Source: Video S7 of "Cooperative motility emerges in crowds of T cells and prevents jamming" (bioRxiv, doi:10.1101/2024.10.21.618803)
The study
The authors film mouse immune cells (T cells and neutrophils) moving in narrow single-lane microchannels, where cells cannot overtake each other, and combine this with computer simulations to ask how crowding affects motility.

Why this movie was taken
It is an example of neutrophil traffic. Neutrophils were isolated from bone marrow of Lifeact-GFP x nTnG mice, pulsed with LPS for 30 minutes, and loaded from one side into fibronectin-coated PDMS channels (6 µm wide, 5 µm high), with no chemokine added to the channels. Lifeact-GFP labels F-actin, shown as dark grey on a light background; orange is most likely the nuclear tdTomato signal (the colours are not explained for this movie). Single panel; channels run horizontally, one above another. Widefield, 20x objective, single z-plane, one frame every 20 s; the printed clock runs from 00:00:00 to 00:59:40 (h:min:s). Scale bar 40 µm.

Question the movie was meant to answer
How do neutrophils move in straight single-lane channels, alone and near other cells?

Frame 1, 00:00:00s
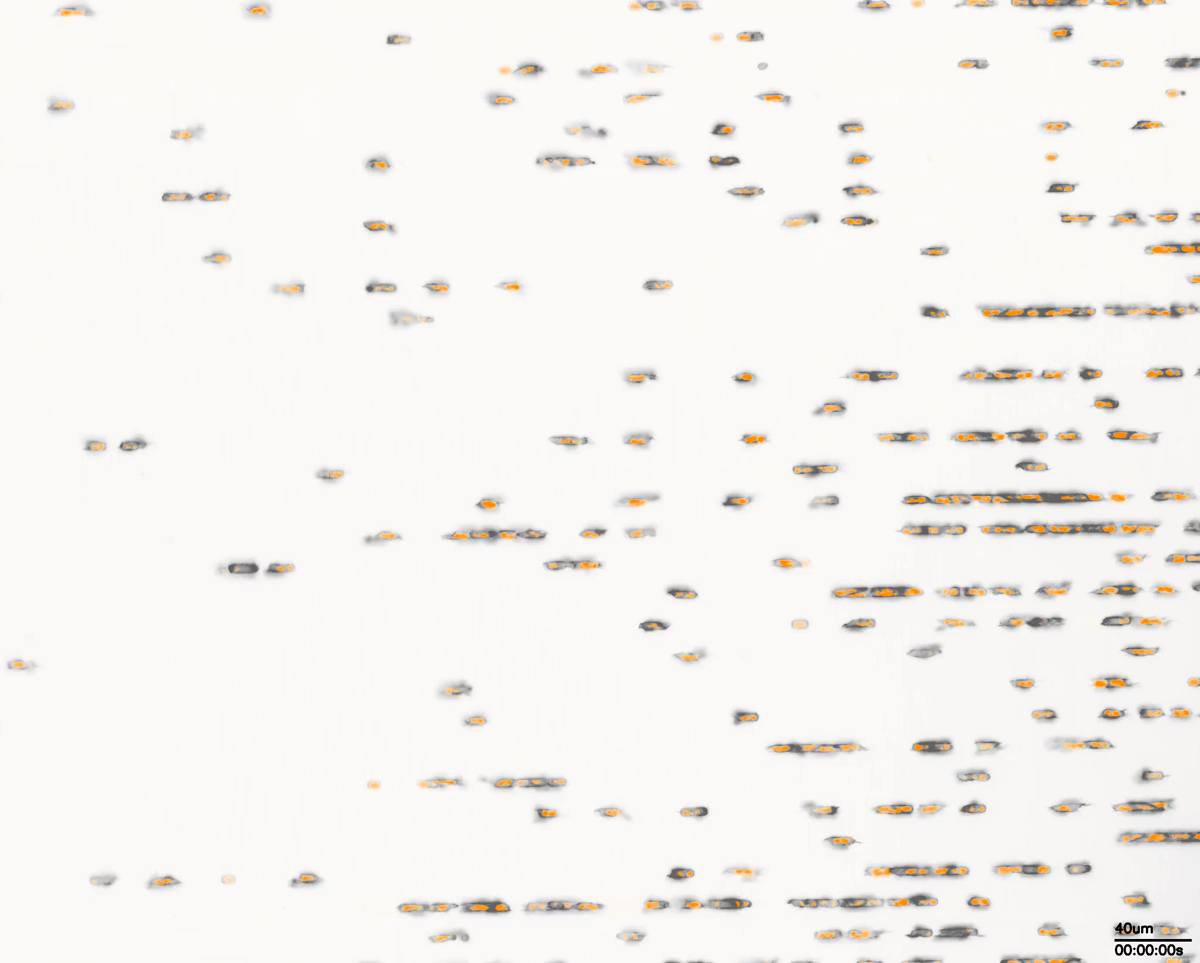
LPS-primed mouse neutrophils have spread into fibronectin-coated channels meant to hold one cell abreast, so that each cell fills the lane and none should pass another. Neutrophils are fast amoeboid crawlers: from other work, actin polymerisation pushes the front forward while myosin II contracts the rear, and confinement lets them move with little specific adhesion. Their lobed nucleus, the stiffest part of the cell, deforms to fit. With no chemokine supplied, direction should depend on each cell's own polarity, the channel walls and its neighbours, though neutrophils can also release attractants such as LTB4. The experiment asks whether a cell that meets another stops, turns back, pushes or follows.

The population is already unevenly distributed: cells are dense toward the right, which is probably the loading side, and sparse, mostly single, farther in. Single cells are elongated to roughly 16 µm, many with a tapered end, consistent with polarised, confined cells. Others sit end to end in trains, the longest about 120 µm, where several nuclei lie within nearly continuous F-actin signal. Lifeact brightness varies between cells, and a few nuclear spots have almost no F-actin around them, possibly dying cells or debris. One frame cannot show whether trains are moving or jammed, or which way any cell is heading.

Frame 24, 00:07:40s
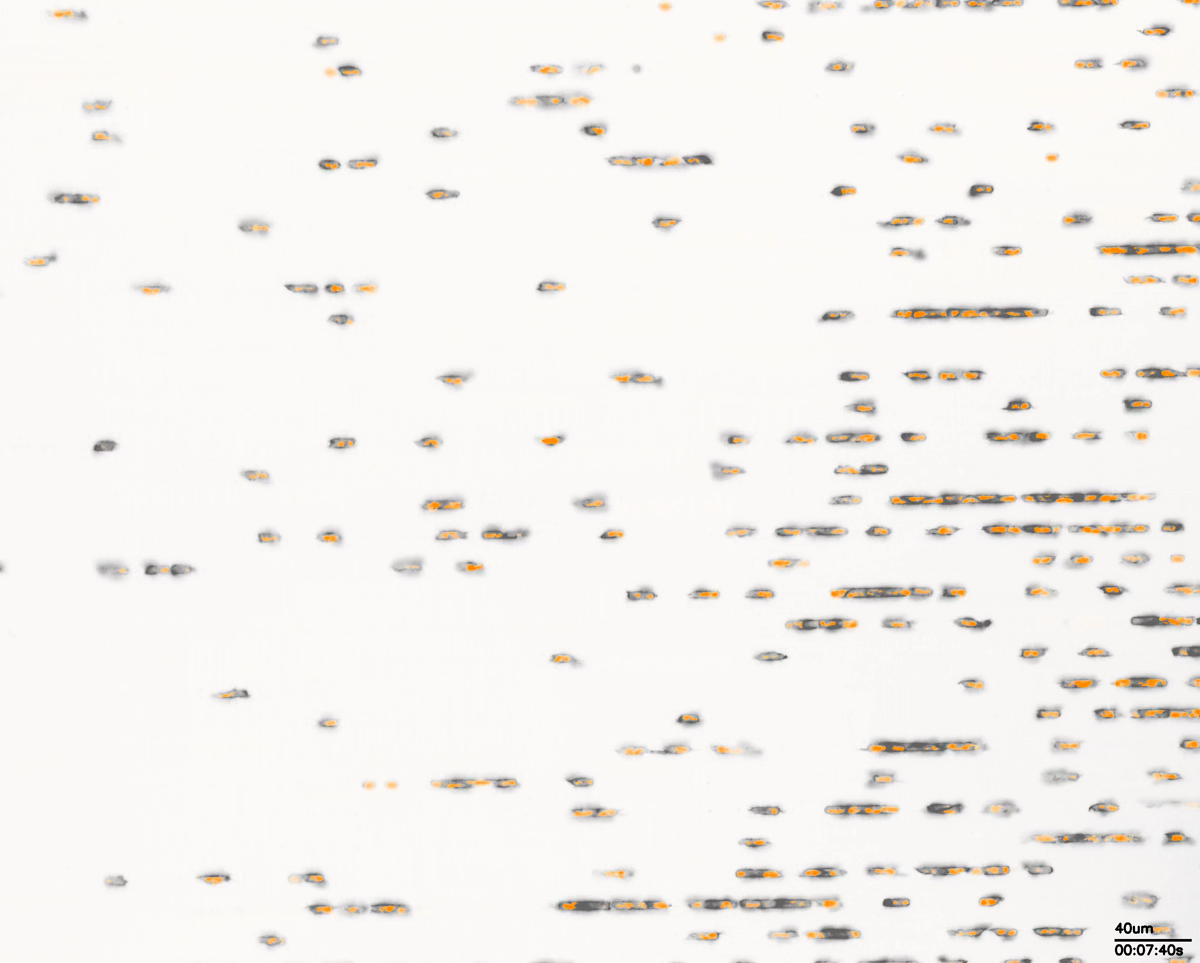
The neutrophils are migrating mainly away from the crowded side, and most trains form and break up instead of staying jammed. Many isolated cells crawl persistently at roughly 5–15 µm/min, keeping one F-actin-rich body around the nucleus.

A train forms when a faster follower reaches a slower leader, as when two mid-field singles close into a pair. It dissolves when front cells, with open channel ahead, pull away: one dense train shed three singles while those behind compacted into a new train. Another advanced largely intact at about 6 µm/min, behind a single cell that kept its lead. A neighbour thus probably limits whoever is behind it without stopping its motor.

Not all cells share one direction. One ran toward a long, nearly stationary train, met its front, and then moved back out, suggesting that contact repolarised it, though spontaneous reversal is possible.

A crawling cell can also move a load. In one upper channel, a single running crowdward reached an immobile, F-actin-poor nuclear spot at about 00:05:20 and drove it some 25 µm ahead of its front, although this does not show that a cell can shove a live neighbour. The outward bias may reflect entry polarity plus blocking from behind; a cell-made attractant gradient cannot be excluded.

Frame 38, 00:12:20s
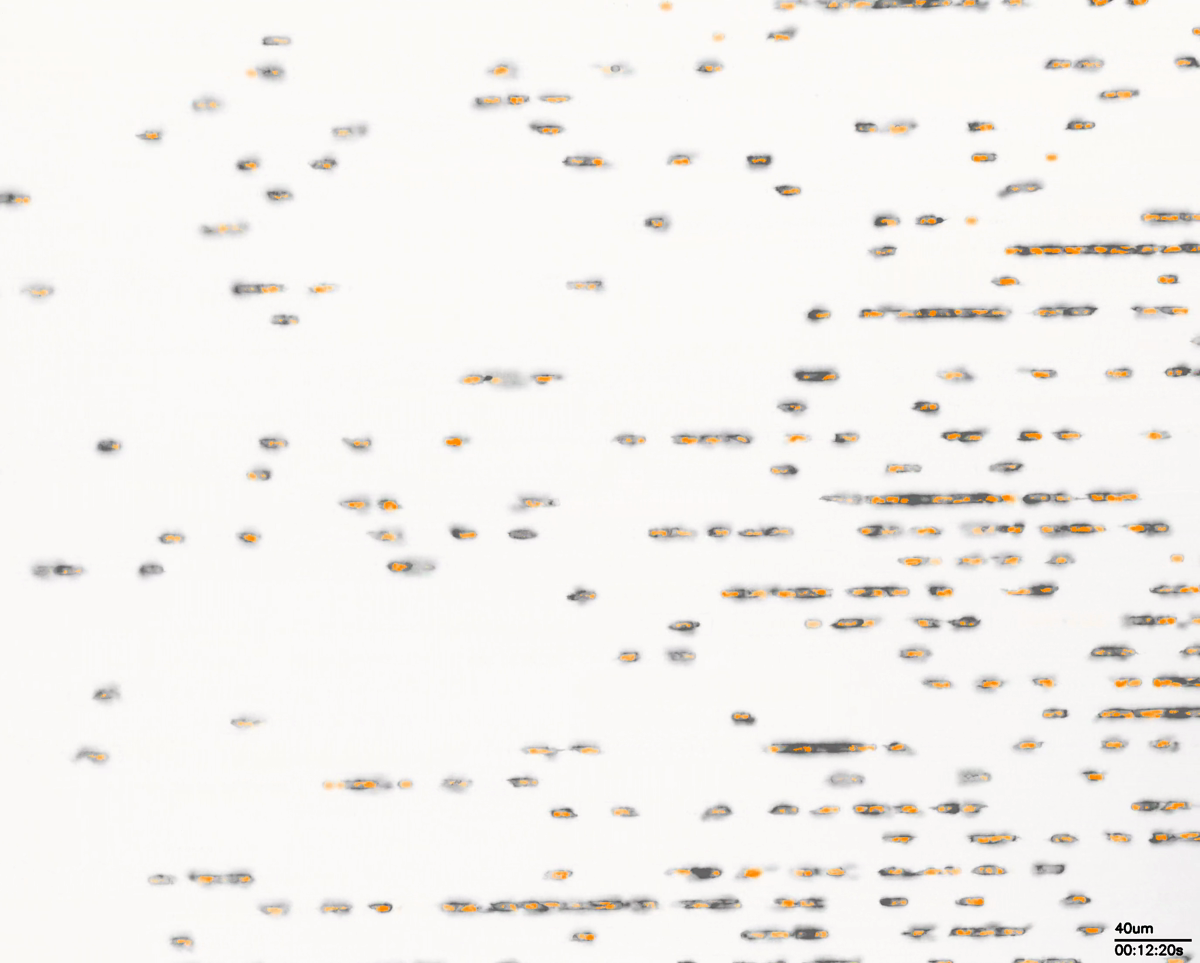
Train motion now looks governed by the front cells more than by train length. One compact train in the lower part of the crowd advanced about 50 µm (roughly 11 µm/min), as fast as many single cells, and only its last cell lagged. In the middle of the crowd, two trains of similar length fused into a longer one whose front gained little ground, then loosened into groups again. This fits several motors running in series behind one leader, although pushing by followers cannot be excluded.

A follower need not stay behind. In one sparse channel, a cell with a bright nucleus caught a slower leader with a faint nucleus at about 00:11:00; by 00:12:20 the bright nucleus lay in front and the leader's F-actin trailed behind. The faster cell has most simply squeezed past, so the lane is not strictly single file.

Leaders often hesitate. The single cell ahead of another nearly stationary train drifted back, touched it and moved off again, so such contacts are brief rather than adhesive.

Trains also break up from behind, which extends my earlier account: as a four-cell train scattered, its front pair moved outward while its rearmost cell backed about 25 µm toward the crowd. That cell had probably repolarised, since its rear was its only open side.

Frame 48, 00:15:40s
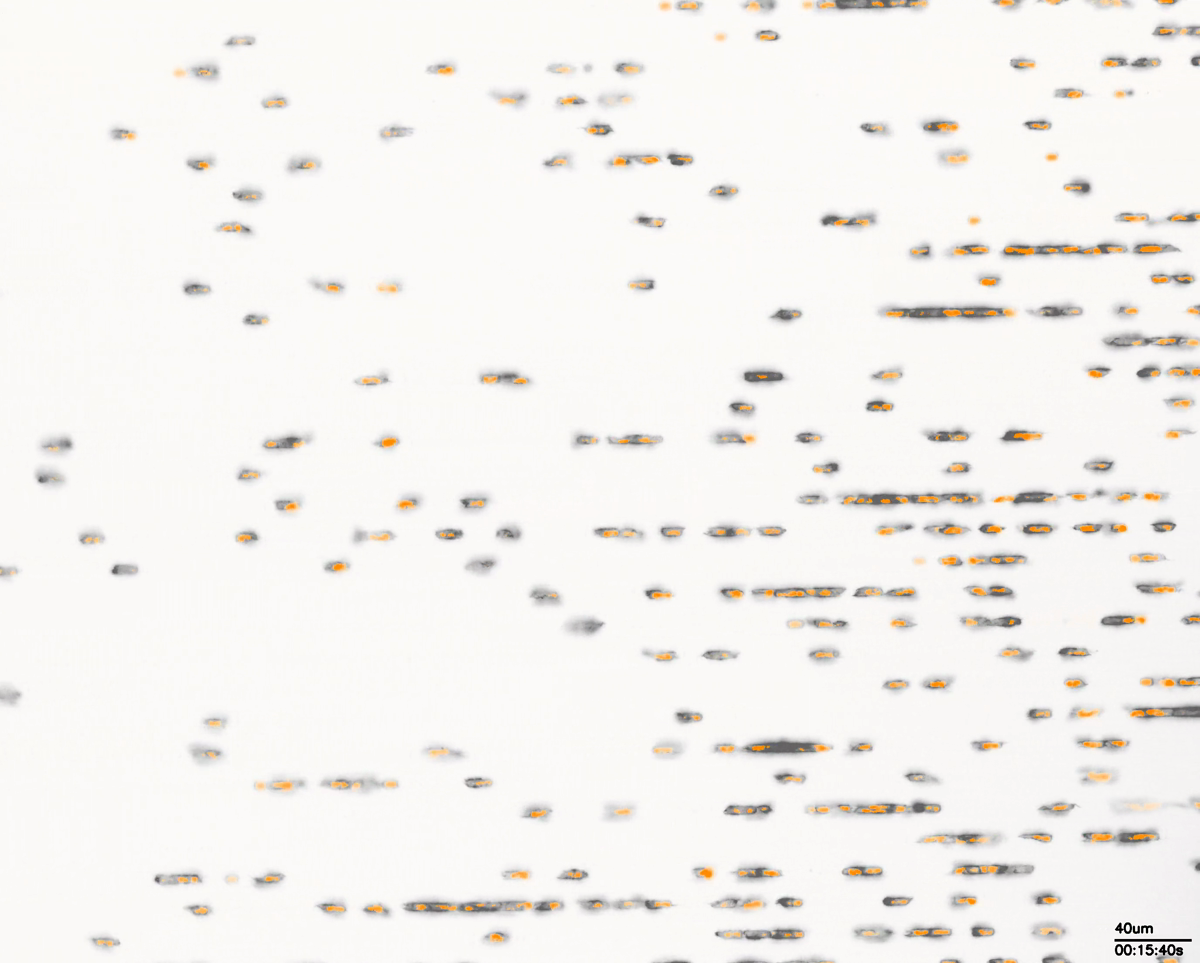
Many neutrophils now choose direction independently of the crowd, although about three quarters of the moving separated cells still head outward. In the sparse zone, one lone cell ran about 60 µm toward the crowd at roughly 18 µm/min with no neighbour touching it, and another entered from the uncrowded side heading the same way. In one upper channel, a short train spread apart while all its cells moved crowdward. Inward runs without a visible collision suggest that contact is not needed to set polarity, and they argue against a strong shared outward attractant, though local signals remain possible.

Separation can also be active: a touching pair split as one cell crawled outward and its partner crowdward, probably because each had polarised toward its own open side.

Pushing a passive load is seen again: the front of a short train in a lower channel drove two F-actin-poor nuclear spots about 35 µm outward, at some 11 µm/min, and then let them lie.

Within the crowd, queues keep exchanging members. Scattered cells in one lower channel closed into a train of about 70 µm, whereas a long train's front cell stepped out as the single cell ahead drifted back toward it, narrowing the gap.

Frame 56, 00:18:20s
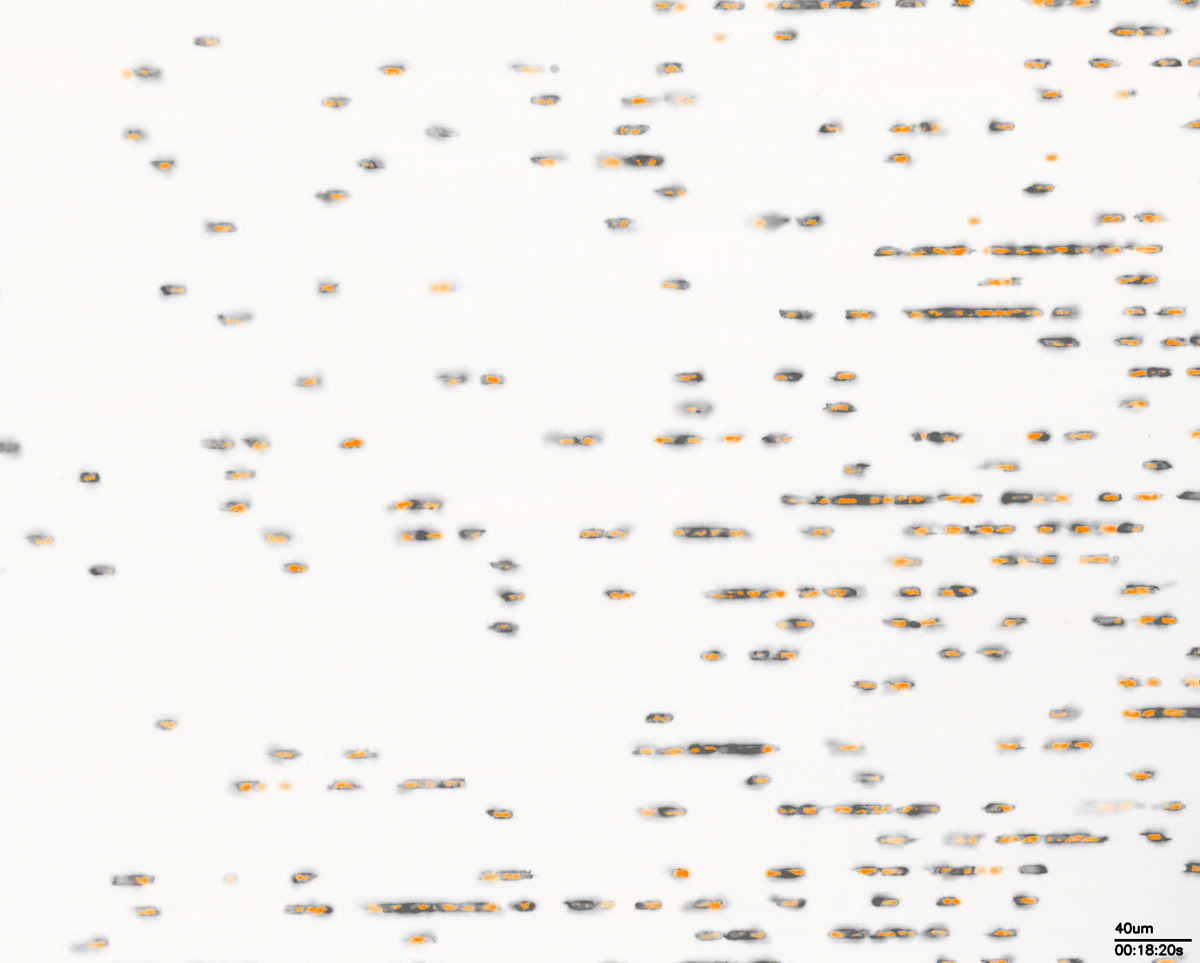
Trains are now also growing from opposed traffic, which extends my earlier account of faster followers catching slower leaders. In one sparse mid-field channel, a crowdward cell has met an outward one and the two sit in contact, with a third closing in from the crowd side. In a lower channel, two single cells have each run about 40 µm (roughly 15 µm/min) toward each other and remain apart, so the gap between them has closed from both ends. Several upper-channel singles also keep running crowdward, supporting self-set polarity.

A dense train near the crowd's edge advanced about 28 µm as a unit (roughly 10 µm/min), caught the slower cell ahead and left its own follower behind. Its members were probably aligned in polarity, although pushing cannot be excluded. Elsewhere a compact pair split: its outer cell ran nearly 40 µm outward while its partner backed slightly crowdward, again suggesting that contact creates no lasting adhesion.

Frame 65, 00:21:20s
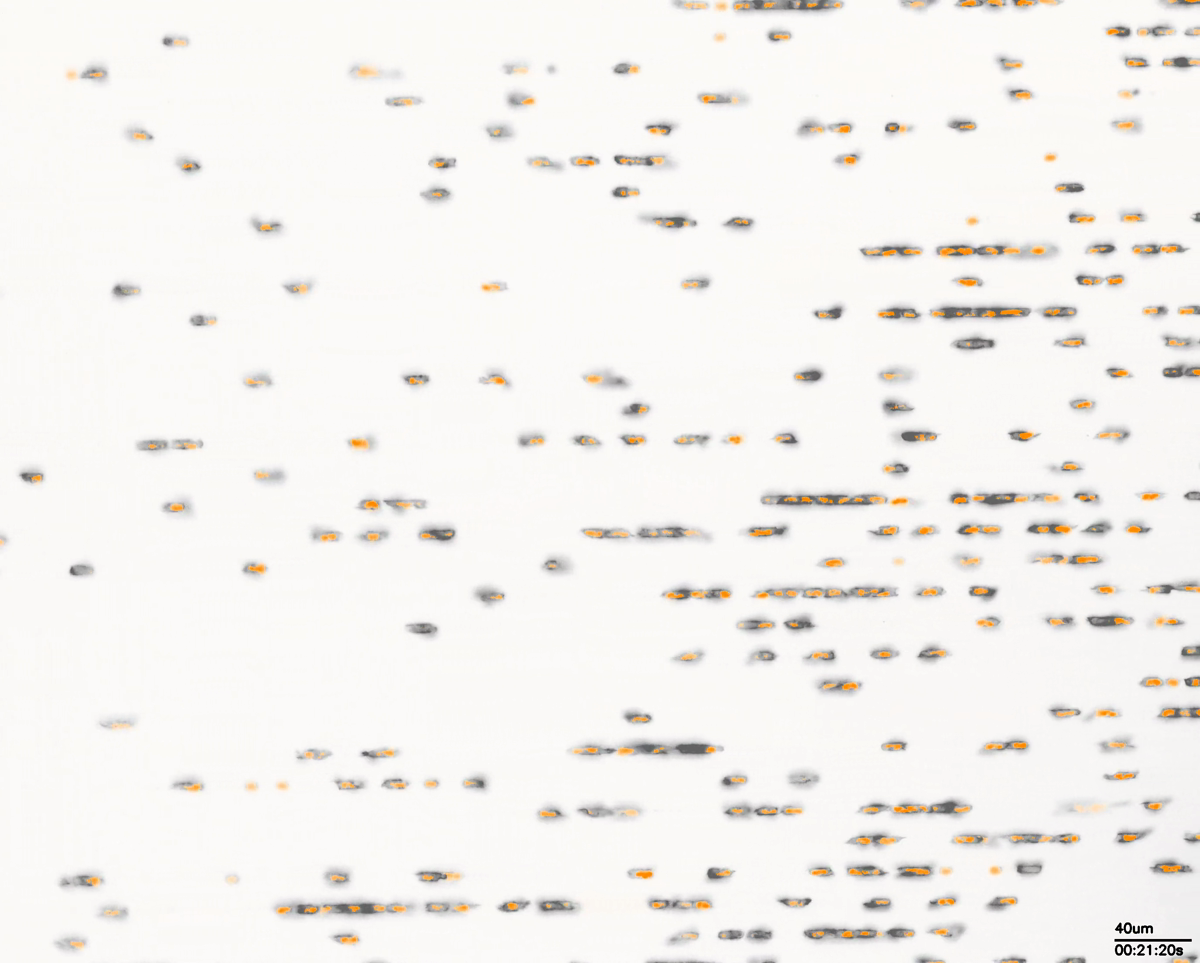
Head-on meetings between neutrophils look short-lived, and one has let two cells change places. In a lower sparse channel, the two cells I described approaching each other touched around 00:19:20, shared one body for about a minute, and had separated by 00:20:40. The cell that had been on the outer side, about half as bright again in Lifeact as its partner, now lies on the crowd side and keeps running crowdward, while the dimmer one stays near the meeting point. Reversal would have left each cell on its own side, so the two most simply squeezed past each other.

A meeting with a train ended differently. One single running crowdward met a cell stepping out of the train's front, and the two stayed together. Other train members shifted crowdward and merged with their followers, so the cells behind gave no clear outward push. Partners also change quickly: a middle cell left its crowd-side neighbour, touched the cell ahead, then separated again.

Unopposed trains still travel. The compact lower train advanced nearly 30 µm (about 10 µm/min), and another caught a leader that had stalled. The long upper train opened into groups as its rear cells moved crowdward, again suggesting little lasting adhesion.

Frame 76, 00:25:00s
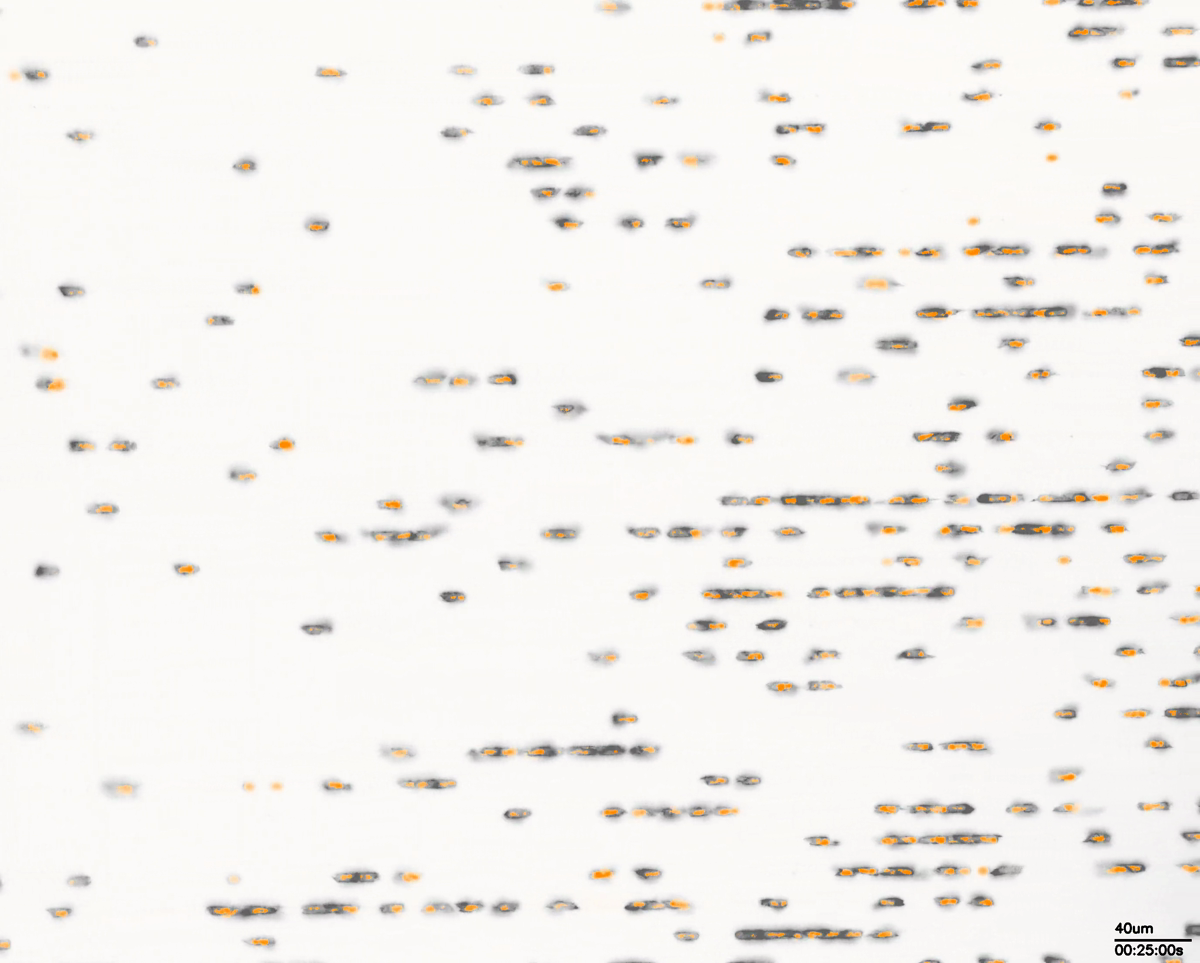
The neutrophils keep sorting themselves by individual polarity, with opposed runs bringing more cells into contact. In one upper sparse channel, a crowdward cell ran nearly 60 µm (about 16 µm/min) and now almost touches an outward cell. Lower down, a four- to five-cell train advanced about 30 µm, front and rear together, while a crowdward single ran into its front. This contact is too recent to show which side will yield.

In a neighbouring lower channel, another head-on pair changed places. An outward cell with a faint nucleus and a crowdward cell with a bright one touched at about 00:21:40 and stayed merged until about 00:23:20; the faint one then ran on outward and the bright one lay on the crowd side. The slow exchange suggests that squeezing past takes effort.

Followers still gather behind slow leaders: in the lowest crowded channel, a train caught two hesitating cells and compacted behind them into a queue of roughly 65 µm.

Crowded trains loosened differently in separate channels. In one upper train, the front cells moved about 40 µm outward, opening gaps behind them. In another, the leading single and pair moved out while the train's core drifted some 20 µm crowdward. Such gaps suggest that the cells separate by crawling apart rather than by being pushed, though brief pushing remains possible.

